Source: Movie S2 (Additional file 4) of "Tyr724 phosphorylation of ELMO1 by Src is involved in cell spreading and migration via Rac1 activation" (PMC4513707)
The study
The authors ask how tyrosine phosphorylation of ELMO1 by Src-family kinases bears on Rac1 activity and on cell behaviour on extracellular matrix. ELMO1 and its partner Dock180 together act as an exchange factor for the small GTPase Rac1. They made mouse fibroblast (NIH3T3) lines stably expressing Dock180 with an empty control vector, wild-type ELMO1, or ELMO1 with tyrosine 724 changed to phenylalanine (Y724F).

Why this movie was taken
It is the wild-type ELMO1 line (with Dock180) in a cell spreading assay; companion movies show the control and Y724F lines. Cells were trypsinized, held in suspension for 30 min, then placed on glass-based dishes coated with 10 µg/ml fibronectin. Filming began immediately after plating. Single panel, differential interference contrast (DIC), no fluorescent marker. One image per minute for 1 h, 61 frames; the printed clock runs from 00:00 to 01:00 (read as hours:minutes). No scale bar is visible in the frames supplied.

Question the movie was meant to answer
How do the shape, area and edges of these cells behave over the first hour after plating on fibronectin, for comparison with the other lines?

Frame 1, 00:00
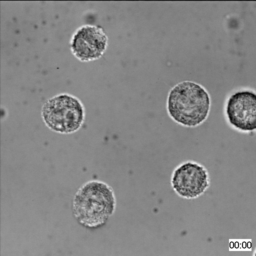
These NIH3T3 fibroblasts have just settled on fibronectin after trypsin stripped them from their dish and 30 min in suspension deprived them of anchorage. In fibroblasts generally, integrins, chiefly α5β1, bind fibronectin and cluster, activating Src-family kinases and FAK. Signals from these adhesions recruit exchange factors such as ELMO1–Dock180, which load Rac1 with GTP. Rac1 then drives Arp2/3-dependent actin branching through the WAVE complex, so a thin lamellipodium pushes outward while new adhesions anchor it and myosin tension resists. This line carries wild-type ELMO1, with tyrosine 724 available for phosphorylation; comparing it with the vector and Y724F lines asks whether that site matters for spreading. DIC shows only shape and edges, so Rac1 activity and phosphorylation must be inferred.

At time zero the cell bodies are all rounded, with steep margins outlined by strong edge contrast, and none shows a broad, flat lamella or a clear front and rear. Two blurred specks, probably debris on the glass, suggest that the focal plane lies above it, so a very thin skirt could be missed. Several cells have a finely scalloped rim, probably surface folds, microvilli or small blebs holding spare membrane. The largest, slightly oval cell has a softer margin on one side, perhaps the first flattening, though focus could explain it. The smooth, strongly refractile cell at the field's edge probably sits higher and is less attached.

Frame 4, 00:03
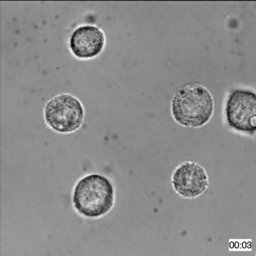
The fibroblasts are still in the early attachment phase as far as this focal plane shows: cortical tension apparently holds their bodies round, and no broad lamellipodium is visible. The largest cell loses its soft margin over these minutes and becomes rounder and smoother, while its body shifts by about a fifth of its diameter; its neighbours move much less, so this is the cell's own motion rather than stage drift. The uppermost cell also loses its scalloped rim and looks more compact. Both could be contracting, or rocking and changing height on a few weak adhesions.

Two blurred specks stay put while the largest cell moves, so they probably lie on the glass, below the plane in focus. Thin skirts close to the fibronectin would be missed here, and spreading may already have begun.

The cell at the field's edge departs most from a sphere: its outline becomes angular, and a clear round body, perhaps a bleb or vacuole, appears at its side. Local anchorage against cortical tension could make such corners. Short projections on the lower small cell may be filopodia or membrane folds.

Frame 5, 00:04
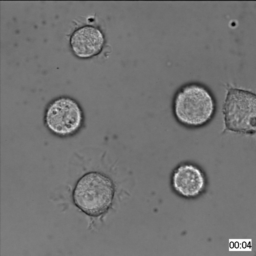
At least three of the fibroblasts have already begun to engage the fibronectin. The largest cell has a very faint, thin skirt around its still-domed body, crossed by radial spikes or folds reaching roughly half a body diameter outward. The uppermost cell has fine spikes on one side and a small curled ruffle on the other, and the angular cell at the field's edge has spikes at its corners. Filopodia probably probe and anchor while branched actin, presumably Rac1-driven, fills in a thin lamella; some spikes could instead be retraction fibres.

This need not have grown in one minute: halos and internal contrast reverse in every cell, and debris on the glass sharpens at the same moment, so the focal plane moved down to the glass and revealed structures that were out of view. Onset therefore cannot be timed from this step. The other three cells remain round without visible skirts, suggesting asynchronous attachment; their apparent shrinkage is probably optical.

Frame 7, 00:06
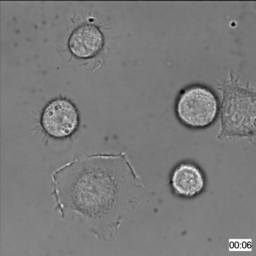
The largest fibroblast is now flattening quickly: its domed body loses its steep margin and merges into a broad, thin lamella. The lamella gains ground on its right and lower sides, but its upper edge draws back slightly. That edge first thickens along one stretch, then along most of the upper and left perimeter, giving straight segments that meet at corners. Presumably Rac1-driven actin is still pushing while poorly anchored stretches fold up as ruffles and are pulled taut by tension between adhesion points. DIC cannot separate folding from contractile edge bundles.

The vacuole-bearing cell joins in. It grows radial spikes within two minutes and its dark rim fades by almost half, which suggests its body has settled lower against the fibronectin; focus drift alone is unlikely, since the small round cell's rim fades far less. The uppermost cell extends spikes around more of its rim and enlarges its curled ruffle. The angular edge cell flattens and its near margin advances slightly while the nearest round cell also shifts toward it, so the two come into contact. Entry into spreading is clearly asynchronous.

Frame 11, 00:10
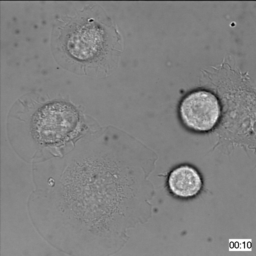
Four of the six fibroblasts are now in rapid, broadly isotropic spreading, presumably because adhesions to fibronectin hold each new strip of membrane that Rac1-driven branched actin pushes out. The largest cell roughly doubles its footprint in four minutes. Its thickened, cornered rim first rounds into an arc, then lies inside a new thin lamella advancing beyond it, and soon disperses. This favours transient ruffling over the stable contractile edge bundle I left open. Its right margin ends scalloped, so anchorage or protrusion there is probably uneven.

The vacuole-bearing and uppermost cells repeat the sequence later: spikes become bridged by sheet, one side folds into a ruffle, then a smooth lamella spreads around a lowering body. The vacuole-bearing cell keeps folds where it meets the largest cell. The edge cell loses its taut margin and extends, spiky, around and perhaps beneath its round neighbour. That neighbour and the lower small cell remain domed, though the latter puts out a fine process.

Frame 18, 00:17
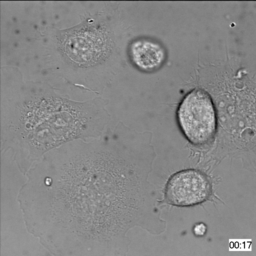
The two fibroblasts that had stayed domed now begin spreading, while the early spreaders shift from fast expansion to reshaping. The round neighbour stretches along its border with the edge cell and grows spikes and small ruffles at its poles, mainly the lower one. The small cell first pulls into corners where spikes anchor, then broadens and loses its steep margin. Both seem to repeat the early cells' sequence, with adhesions gradually overcoming cortical tension.

The largest cell now gains less ground, its left margin advancing only slowly after about 00:15 and its rim turning wavy, with a local lobe beside a concave stretch. Protrusion and adhesion are probably becoming patchy as membrane tension rises. The vacuole-bearing and uppermost cells keep flattening, exposing the nucleus and nucleoli. Their thin lamellae approach each other by about 00:13, and a ridge, probably a ruffle, rises where they meet near 00:16. The edge cell's curled ruffle persists and clear vesicles become prominent nearby, possibly macropinosomes.

A new round cell enters and drifts steadily past the uppermost one, so it is not yet anchored and has not begun to spread.

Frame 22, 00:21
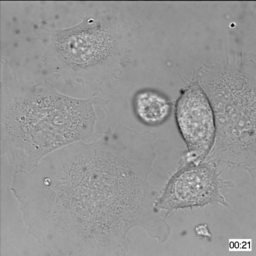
The two late fibroblasts now spread productively but along an axis, unlike the broad discs the early cells made. The round neighbour tapers into a spindle, extending its lower pole along the edge cell while its steep rim thins. A ruffle rises where that pole meets the small cell, curls up by 00:20 and then shrinks; presumably Rac1-driven membrane lifts where contact leaves little free fibronectin. The small cell flattens enough to reveal its nucleus and pulls into a triangle with spiked, probably anchored, corners.

The largest cell still gains ground slowly at its left margin and lower-right lobe. The vacuole-bearing cell loses the ridge on its upper side and shows concave edges there and along the largest cell, suggesting tension between anchored points. The edge cell's curled ruffle subsides and its large vesicle collapses as it flattens.

The newcomer slows beside the spindle cell, then slides on; a thin process between them at 00:21 may be an early tether.

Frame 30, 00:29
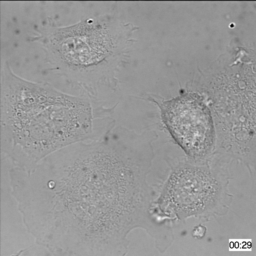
The two late fibroblasts now convert their elongated shapes into broader spreading. The small cell loses its steep rim, fills the gaps between its spikes with thin lamella and changes from triangle to rounded, flat sheet. From about 00:22 a small ruffle forms at its lower-left corner, rises by 00:24 and then persists, so protrusion there, presumably Rac1-driven, seems to outpace adhesion. The spindle cell withdraws its lower pole from this neighbour as their shared ruffle disappears by 00:24, then shortens and widens. Its new anchor points are probably a side process that thickens into a tapered corner and an upper pole that ruffles against the edge cell.

The newcomer slides past the small cell and is gone by 00:28. The process stays with the spindle cell, so my suggested tether held no lasting attachment.

The largest cell is near its area plateau. The vacuole-bearing cell throws up a long fold along its upper-left margin at 00:27, which within a minute gives way to a taut concave edge ending in a new corner, while its right-hand flap shrinks into narrow processes; contractility probably now shapes it. The edge cell raises a fresh ruffle around 00:28, so ruffling outlasts rapid expansion.

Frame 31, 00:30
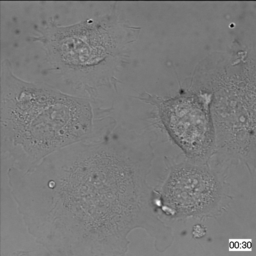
The fibroblasts have mostly stopped gaining area quickly, and membrane activity is now concentrated at a few edges. In one minute the small cell's lower-left ruffle changes from a spread, branching fold into two compact, highly refractile lumps drawn closer to the cell body. The sheet has probably lifted and folded back on itself because presumably Rac1-driven actin pushed it where adhesion was weak; DIC cannot show whether it is also closing into macropinosomes. Elsewhere this cell's flat lamella barely changes.

The spindle cell's upper-pole ruffle, by contrast, opens into a broad fan against the edge cell, whose own upper ruffle shrinks. The spindle cell's tapered side corner splays into finer processes, and spikes lie along the neighbouring margin, consistent with new anchorage widening the cell. The vacuole-bearing cell's right-hand flap thins further.

Granules and vesicles look different in several cells at once, so a small focus shift is likely and I do not read vesicle loss into it.

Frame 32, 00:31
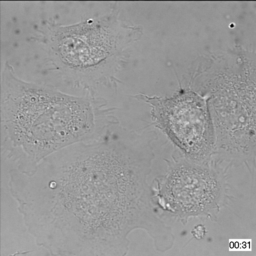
The spindle cell is now building a lamella on its free side. Its left margin, a steep line a minute ago, gains a granular shelf with a scalloped, finely ruffled rim running from the splayed side corner partway down the body. Presumably Rac1-driven actin is filling the space beside that anchor, which supports the idea that the corner's attachments guide widening. Its lower-left margin stays thick and straight, so tension probably still dominates there. The upper-pole fan collapses to a narrow bright fold against the edge cell, suggesting protrusion that never gained a hold there.

The edge cell's own upper ruffle disappears, while fine folds appear along its upper-left margin. The small cell's two lumps draw out into a ragged fold extending up its left edge, so the compaction at 00:30 was one phase of continuing ruffling, not a completed closure.

Spikes sharpen and granules change across several cells, so focus probably shifted again; I do not count these spikes as newly formed.

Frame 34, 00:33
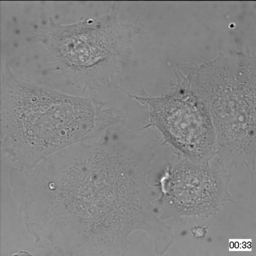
The small cell now shifts its ruffling along the edge. The ragged fold joins at 00:32 into one raised sheet ribbed back to the body, then clears from the lower-left corner and contracts into a short crescent higher on the left side. Presumably Rac1-driven actin is remodelling a flap that still lacks firm adhesion. A clear round vesicle is left where the fold's lower end lay, possibly a macropinosome, though DIC does not show it closing.

The spindle cell's new shelf gains little ground. Its scalloped rim becomes a smooth concave arc between the upper side corner and a second spiked corner below, as expected if tension pulls between two anchors. Its upper-pole fold is gone by 00:32 and its steep border with the edge cell softens, so the body is probably flattening.

The vacuole-bearing cell's right-hand flap reopens as a thin, round-edged fan, so the shrinkage I described was not a steady retraction. The largest cell stays near plateau.

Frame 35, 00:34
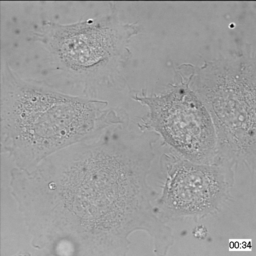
The small fibroblast resolves its ruffle within this minute: the tall, refractile crescent on its left side collapses to a low granular ridge against the body. A thin ribbed fan now shows at its upper left, beside the spindle cell, and fine spikes line the margin below. Protrusion, presumably Rac1-driven, has probably shifted to free substrate there while the unanchored flap subsided, continuing the ruffle's upward migration. Some of its membrane may have been internalized, but DIC cannot show that.

The spindle cell keeps its tapered side corner, while the lower spiked corner breaks into a short, branched ruffle. At its upper pole, a delicate arched sheet bridges neighbouring spikes, like the web-filling seen during early spreading.

The vacuole-bearing cell's rounded fan narrows again to pointed folds as a straight process extends above it, so this edge is cycling between protrusion and withdrawal. Granule contrast changes in several cells, probably from focus, so I read nothing into the vesicles. The largest cell shows no clear area change.

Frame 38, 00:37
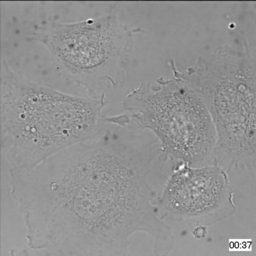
The spindle cell now turns its anchored corners into broad lamella. A thin sheet with a ruffled rim fills the concave gap between its side corner and upper pole, and the arched web at that pole breaks into branched, upright ruffles. As its body loses steep edges and dark contrast, it is probably flattening as well as widening; presumably Rac1-driven protrusion is overtaking the tension that held the edge concave.

The small cell's upper-left fan grows into a spiked sheet by 00:35, then folds back and compacts into highly refractile lumps against the spindle cell, so this site also failed to hold, as at its lower left earlier. From 00:36 ruffles rise on its opposite, right side, suggesting protrusion is redistributed around the rim.

The vacuole-bearing cell pushes its right-hand flap out as a folded wedge, almost meeting the advancing spindle cell; contact is not clear. The largest cell ruffles along its left margin without obvious area gain. Its clearer nucleus, and the edge cell's larger vesicle, may partly reflect focus.

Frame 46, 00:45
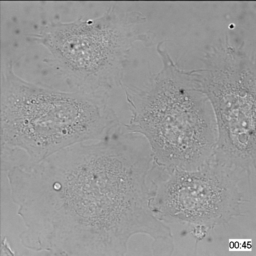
The fibroblasts are now resolving tall ruffles into flatter, quieter lamellae, while tension shapes the edges between anchored corners. The small cell clears its refractile lumps and right-hand ruffles by 00:40, raises a long fold along its lower-left margin at 00:40–00:41, then loses that too by 00:44. It ends with a thin skirt and fine radial spikes, so failed ruffles did not prevent stable spreading; presumably Rac1-driven protrusion sampled the rim until adhesion caught up.

The spindle cell's upper ruffles give way to a tapered process joined by a taut concave edge to the region beside the edge cell, while its left margin keeps advancing. The vacuole-bearing cell's wedge is joined to the spindle cell by a thread from about 00:39; it thins to that thread by 00:41–00:42, probably a brief contact or retraction fibre, then disappears. The edge cell pushes out a broad, rounded, very thin lobe by 00:39, whose rim folds up from 00:40 into a tall ruffle that shrinks away by 00:45, so a whole new sheet failed to hold.

The largest cell creeps outward only at its lower left, by roughly a quarter of a starting cell diameter by about 00:42; its fading nuclear outline is probably a focus effect.

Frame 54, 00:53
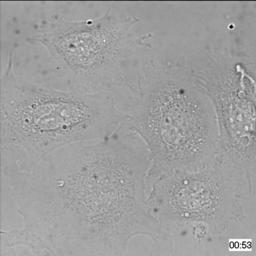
Most of the fibroblasts are holding their spread area while still remodelling their edges, so the late state is a balance of protrusion and tension rather than arrest. The spindle cell loses its tapered upper process, which shortens by 00:48 and is gone by 00:50. Thin, spiked lamella now replaces the taut concave edge there, as expected if presumably Rac1-driven protrusion and new adhesions outlast the old anchor. Its left margin ruffles briefly at 00:47–00:49, then flattens into a point meeting the vacuole-bearing cell's advancing sheet; whether they adhere is unclear. The small cell folds up a ruffle along its left margin at 00:52.

The edge cell, quiet until about 00:50, throws up a tall, highly refractile fold by 00:52–00:53, with a clear vesicle at its base. Since the vesicle is already visible at 00:50, before the fold peaks, it need not be a macropinosome from it. The uppermost cell's right margin also curls into a small ruffle.

The vacuole-bearing cell's centre moves the opposite way from spreading: its granular region narrows and its nucleus gains sharp, contrasty edges, while other cells' centres change little. Its central body is therefore probably thickening, perhaps squeezed by contractile tension, rather than flattening further.

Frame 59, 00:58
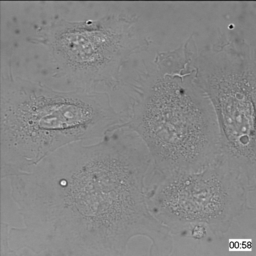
The spread fibroblasts keep cycling their edges through protrusion and fold-back, and most show little further net area gain. The small cell is an exception: its right-hand margin, fringed with spikes since 00:45, is now a continuous thin sheet with a clear outline by 00:56, so this late starter is probably still gaining ground. The edge cell completes a ruffle cycle: its tall fold thickens at 00:54, compacts into a refractile lump at 00:55, shrinks to a small remnant by 00:56 and is gone by 00:57. A clear vesicle remains near its base, but as it preceded the peak, uptake is unproven.

The spindle cell becomes the most active. It extends a very thin sheet from its upper margin by 00:56, whose rim puckers at 00:57 and draws back by 00:58, as a branched ruffle rises nearer the body. Presumably Rac1-driven protrusion again outran adhesion there, though this ruffle may have arisen separately.

The vacuole-bearing cell's central body grows still sharper-edged while most other cells' centres do not, so this is unlikely to be focus alone and suggests thickening under contractile tension. The cell keeps a taut lower border ending in a newly ruffled corner. The uppermost cell changes similarly but only slightly. The largest cell remains near plateau.

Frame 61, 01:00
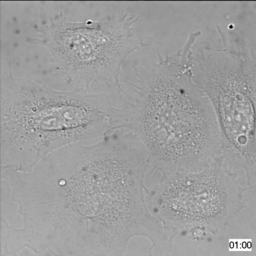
The spread fibroblasts end the hour still turning over their edges, and the spindle cell finishes another failed protrusion. Its branched ruffle thickens into a broad fold by 00:59 while the thin sheet above narrows. By 01:00 the fold has broken into a cluster of small refractile beads, and the sheet has given way to short spikes and a strap-like process. The process ends near the sheet's former tip, so tension probably gathered weakly anchored membrane around a surviving attachment. The beads could be collapsed folds or vesicles; uptake is unproven.

The vacuole-bearing cell's corner ruffle shifts inward along its lower border at 00:59, then disappears. Sharper spikes around the uppermost and edge cells appear with a contrast change across the field, so focus may have revealed them.

All six cells keep thin, spread margins without obvious net area gain over these two minutes, though the vacuole-bearing cell's centre stays steep-edged. Presumably Rac1-driven protrusion continues, but whether tyrosine 724 matters requires the companion lines.

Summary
NIH3T3 cells that lost anchorage in suspension rebuild adhesion on fibronectin. In fibroblasts generally, integrins engage the matrix and activate Src-family kinases. ELMO1–Dock180 can then load Rac1, driving branched actin and lamellipodia against cortical tension. DIC shows only the shape changes; the signalling is inferred. Spread area alone is a weak readout of Rac, because Rac1-deficient fibroblasts still spread, by filopodia bridged with cytoplasmic veils, but lack lamellipodia and ruffles (PMC3817791).

All six resident cells have round bodies at 00:00, seen with the focal plane above the glass. Spikes and a faint skirt are visible by 00:04, and from about 00:06 four cells spread rapidly as broad sheets. The largest is roughly three times its original diameter by 00:10, while two cells stay domed. Those two begin spreading by 00:17, through spindle and triangular shapes, and are broad and flat by about 00:37–00:45. A passing round cell never anchors in view.

Expansion slows at different times: the largest cell's left margin is nearly still by about 00:20, whereas the spindle cell's left margin advances until about 00:50 and the small cell's right margin until about 00:57. Throughout, lamellae advance, lift into ruffles and fold back where adhesion is probably weak, while concave edges suggest tension between anchors. From about 00:45 the vacuole-bearing cell's centre narrows and thickens.

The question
The movie answers the descriptive question clearly for this line, though mostly qualitatively. Round, steep-edged cells (00:00) become thin sheets. Four expand early and nearly isotropically (00:10), and two expand late through elongated shapes (00:30, 00:37). Area rises fast, then nears a plateau in the early cells, while edges keep ruffling and retracting (00:37, 01:00).

It answers the comparison only partly. In the companion control field, four cells are still domed with spikes or small sheets at 00:10; most spread later and one stays domed at 01:00. In the Y724F field every body is still steep-edged and spiky at 00:30; one cell's early lobes are withdrawn by 00:15, and at least two cells are still small and steep at 01:00. Wild-type cells therefore look faster and flatter, but this is one field per line, with few cells, unequal attachment times and focus shifts that obscure onset. Several cells run out of the field or overlap, and no scale bar is visible. Rac1 activity and phosphorylation need biochemical data.

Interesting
1. The early cells spread as discs, whereas both late cells elongate first beside neighbours (00:10–00:30). Crowding might restrict free fibronectin, or the cells might simply differ: isotropic and anisotropic spreading coexist in unmanipulated cell populations, the isotropic cells starting faster (PMC6310885). The pattern is clear but rests on two cells. Plating at different densities, or on isolated fibronectin islands, would separate these explanations.

2. Clear vesicles appear near ruffles, and the edge cell holds large ones at 00:37 and 01:00. Ruffles might feed macropinocytosis, but closure was never seen, one vesicle preceded its ruffle's peak, and other vacuoles are possible. My confidence is low. Fluorescent 70-kDa dextran uptake, with and without EIPA, would test it.

3. The vacuole-bearing cell's centre becomes narrow and sharp-edged from about 00:45 to 00:58: contrast over its nucleus rises by roughly half while the largest, spindle and small cells do not gain contrast, so focus is an unlikely cause. The uppermost and edge cells look similar, but less securely so. This could mark early polarization or actomyosin compression of the nucleus. My confidence is good for the shape in that one cell and low for the cause. Nuclear and actin labels, longer filming and blebbistatin would help.

